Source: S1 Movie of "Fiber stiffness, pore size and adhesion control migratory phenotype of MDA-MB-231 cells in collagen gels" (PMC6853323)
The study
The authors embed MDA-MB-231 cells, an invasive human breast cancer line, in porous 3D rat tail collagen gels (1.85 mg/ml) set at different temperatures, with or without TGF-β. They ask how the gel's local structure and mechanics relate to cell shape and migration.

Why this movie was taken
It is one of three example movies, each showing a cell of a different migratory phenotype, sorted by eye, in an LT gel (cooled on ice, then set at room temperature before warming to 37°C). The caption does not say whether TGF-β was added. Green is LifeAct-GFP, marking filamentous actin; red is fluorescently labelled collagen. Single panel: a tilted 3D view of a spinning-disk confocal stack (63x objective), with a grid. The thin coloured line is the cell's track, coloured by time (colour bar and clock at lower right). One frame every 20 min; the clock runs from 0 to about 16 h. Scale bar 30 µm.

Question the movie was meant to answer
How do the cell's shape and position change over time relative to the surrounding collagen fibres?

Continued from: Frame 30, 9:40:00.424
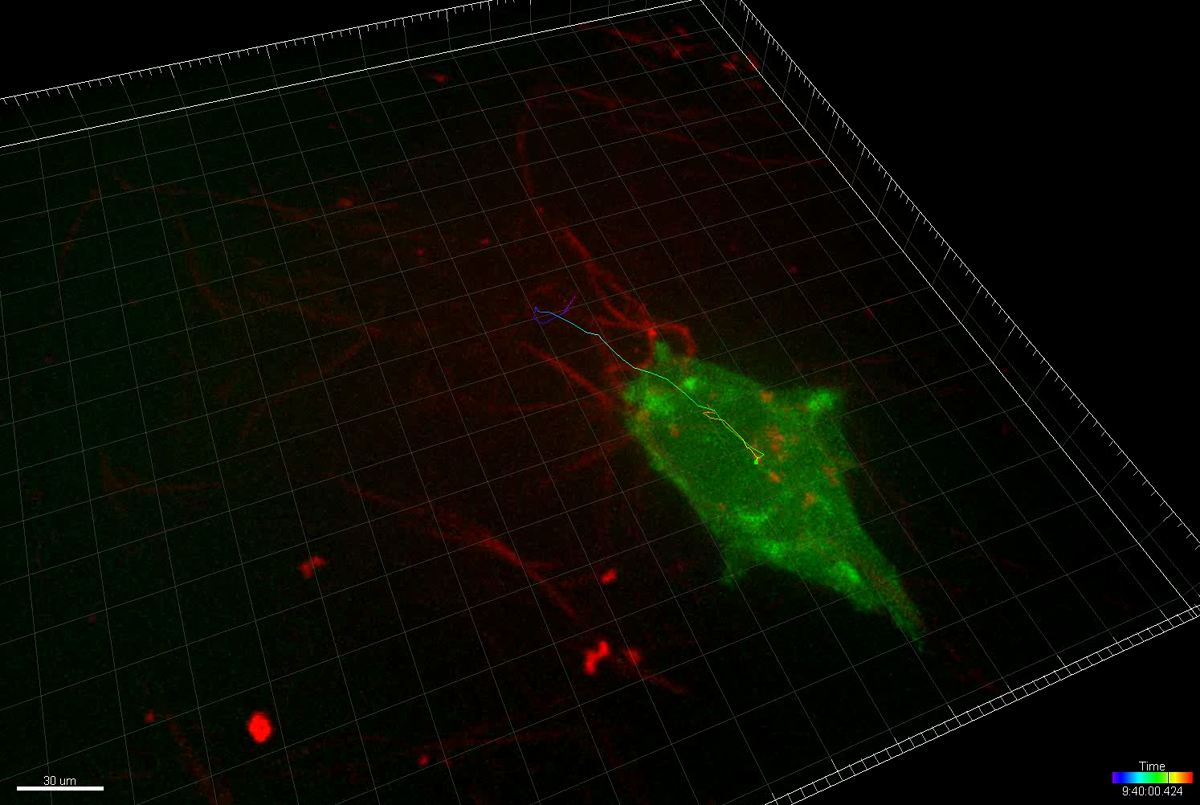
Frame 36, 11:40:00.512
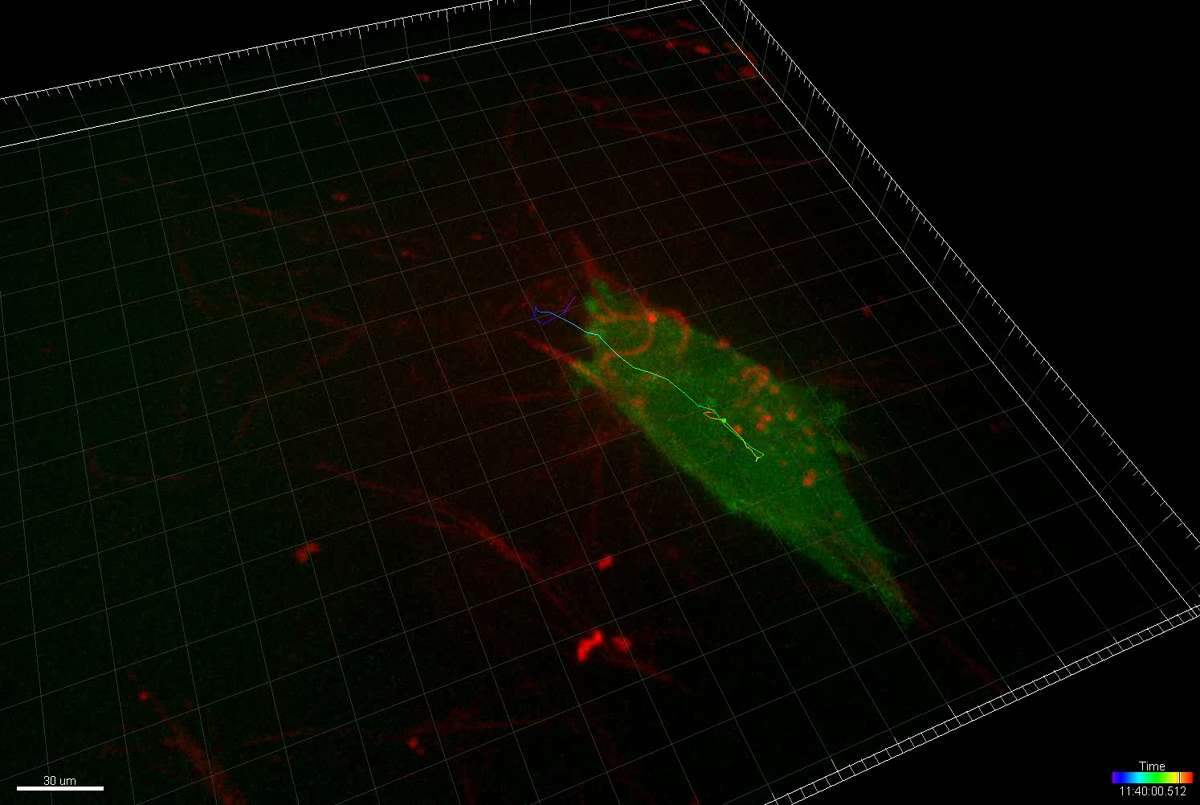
The cell reverses polarity: its former rear becomes the leading end, and it moves back along its own path. The small point beside the hooked bundle grows into a LifeAct-GFP-rich lobe by 10:20 and splits into two prongs by 11:40, each lying along a collagen bundle. The point that had held the rear under tension is thus where the new front forms. In other work on these cells, changes in local gel strain precede a change of direction (PMC3316584). The centre moves back roughly 15 µm beyond drift, mostly after 10:20.

The old tapered front retreats only slightly and stays along its bundle, so the cell stretches into a spindle, probably because adhesion there persists. Competing side protrusions shrink; a bright knob at 10:40 is gone by 11:00. F-actin assembly probably shifts to the new end, although dimming across the body could include bleaching.

The hooked bundle's node shifts back about 5 µm between 10:40 and 11:40 as the cell re-covers it, undoing its earlier displacement toward the cell. Rear tension has probably eased, though pulling by the new front would move it the same way. Contact guidance and traction can both be acting here. Collagen spots rearrange while broadly following the body, consistent with internalised material.

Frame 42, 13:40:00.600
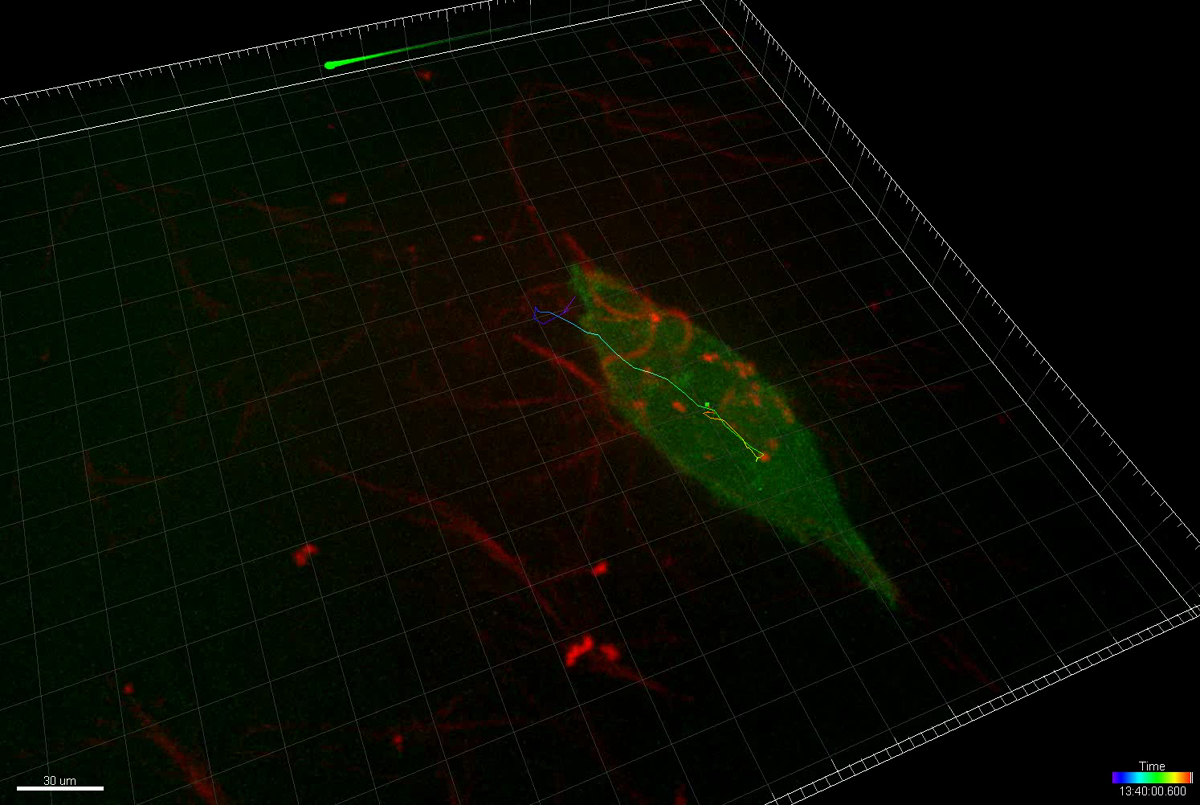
The cell settles into a spindle, keeping its reversed axis but stalling along it: its centre gains about 7 µm in two hours, most of it by 12:20 and partly because side protrusions are lost. It prunes its alternatives instead. Flank protrusions on the old-front side are lost by 12:20, as is a brief tuft beside the tail. One of the two new prongs withdraws, uncovering its bundle, while the other persists along its fibre and is narrow and LifeAct-GFP-bright again by 13:40.

The old front thins into a tail but shortens by only a few micrometres. Persistent adhesion there probably balances a weak new front, so tension stretches the cell rather than moving it. General LifeAct-GFP dimming may reflect less F-actin or bleaching.

The hooked bundle and its node stay almost fixed, so no strong new remodelling is evident. Collagen spots keep rearranging inside this nearly stationary cell, which favours internalised collagen moving in vesicles over spots tied to fixed fibres, though surface transport remains possible.

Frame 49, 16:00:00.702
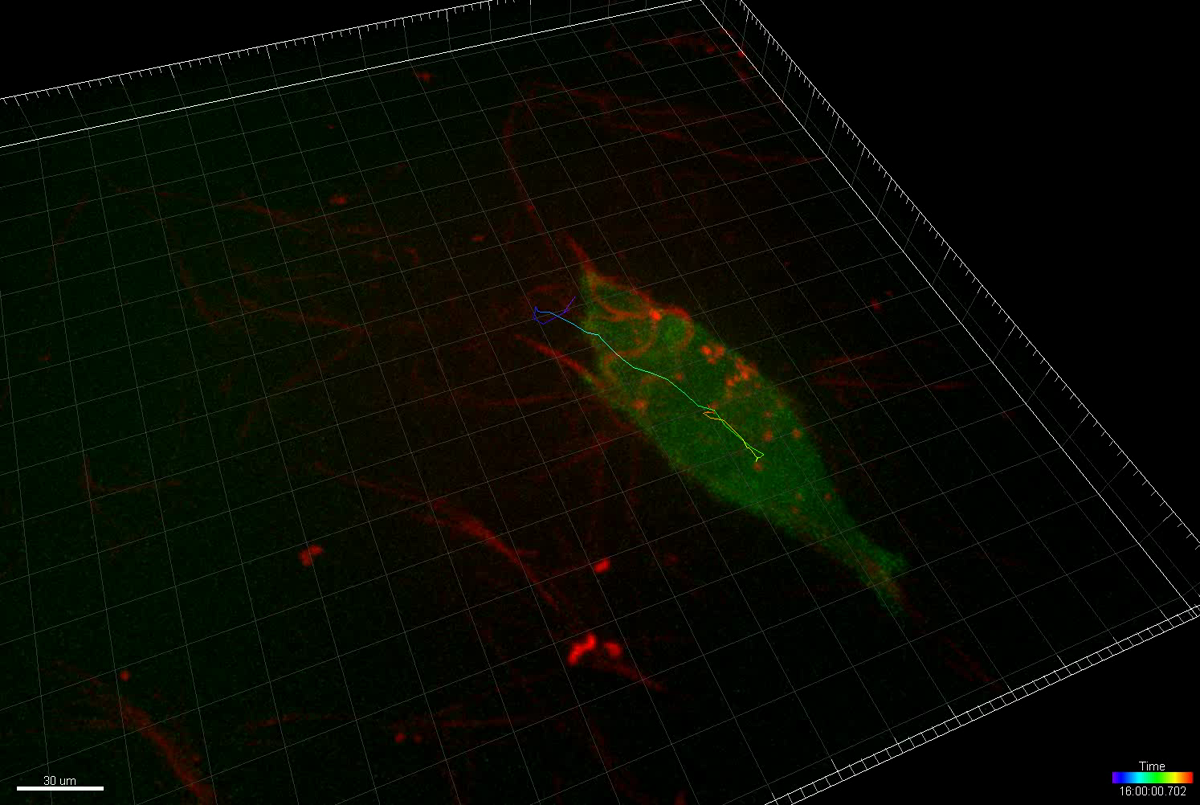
The cell, still stalled in its reversed spindle, resumes probing at both ends by 14:00. Its narrow tail broadens into a small fork, with one arm along the collagen beneath and a new lobe to the side, so the old front can still form protrusions as well as hold on. At the leading end, the surviving prong draws back slightly while the edge creeps onto the bundle its neighbour had uncovered. Actin assembly probably still competes between the ends, leaving the centre almost in place.

The hooked bundle and node stay put, while collagen spots regroup and some appear nearer the tail, again favouring internalised material.

From 14:00 to 16:00 the same image is repeated, so it does not show the cell arresting. Overall, the cell advanced, partly backtracked and ended tens of micrometres from its start. It also left its mark on nearby collagen: the node and the flank aggregate remain about 7–9 µm from where they lay at 4:40, though the cell has gone part of the way back. Lasting displacement of this kind fits the irreversible remodelling of collagen by traction reported for these cells (PMC5635002), although continued pulling could also hold it.

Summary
This MDA-MB-231 cell behaves much like a mesenchymal cell: protrusions compete, one wins, and the body and rear follow, probably through actin assembly, adhesion and actomyosin contraction. It starts broadly spread with many lobes, then withdraws both ends and rounds up by 2:40 with little displacement, and collagen it had held taut recoils. A front forms by 3:20, and LifeAct-GFP brightens there from 4:20. The cell then elongates and advances persistently until about 8:40, as front lobes repeatedly split and merge, finally into one taper along a collagen bundle it has drawn toward itself. It stalls with a small rear point pulling on the hooked bundle, and that point grows into a new front by 10:20. The cell moves back about 15 µm by 11:40, while its old front stays extended as a tail. From then it is a nearly stationary spindle, still probing at both ends at 14:00. Images from 14:00 to 16:00 are repeats, so they say nothing about late behaviour. The large bundles remain recognisable throughout, but those near the cell are displaced by several micrometres.

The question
The movie answers this partly. Shape and position are clear: the cell goes from multipolar (0:00) to rounded (2:40), polarised (4:40 to 6:40) and spindle-shaped (11:40 onward). In this tilted view its centre advances roughly 90 µm, then backtracks to end about 65 µm from its start. Relative to collagen, it both pulls and slides. Beyond general drift, a bundle beside the lost protrusion recoils by 5 µm or more (0:00 to 2:00), the hooked bundle's node is carried forward about 7 µm (2:40 to 4:40), crossing fibres ahead shift about 10 µm toward the front (4:40 to 7:40), and the node is drawn about 4 µm toward the stalled rear (8:40 to 9:40), then shifts back about 5 µm (10:40 to 11:40). The cell moves much farther than any of these, so it mostly passes over collagen it strains. Protrusions lie along bundles at 8:40 and 11:40, which fits contact guidance. Cause is not shown: the projection hides depth, fine fibres are not resolved, no image predates spreading, and one cell cannot link gel structure to phenotype.

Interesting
1. The cell reverses by building a front from its former rear (8:40 to 11:40), at the point where it had pulled on the hooked bundle about an hour earlier. A retained adhesion under tension could seed the new front; in other work, local strain changes precede turns in these cells (PMC3316584). The reversal and the pull are clear, the link is a guess. Test: image paxillin and a Rac or RhoA sensor with traction mapping, and cut the bundle or lower contractility before the reversal.

2. Collagen spots travel with the body and keep rearranging when it stalls (11:40 to 14:00), which suggests uptake and vesicle transport. These cells do internalise collagen I into acidic vesicles, and integrin-bound matrix is sent to lysosomes (PMC11637276). Moderately sure; surface-bound fragments remain possible. Test: co-image a lysosome marker, use collagen with a pH-sensitive dye, and block α2β1 integrin.

3. F-actin brightness predicts direction poorly: the bright tip at 1:00 retracts, while the successful front brightens about an hour after forming. LifeAct may report reinforcement more than choice of front. Low to moderate confidence, since thickness matters. Test: add a volume marker, image every minute, and compare Arp2/3 with LifeAct across many protrusions.

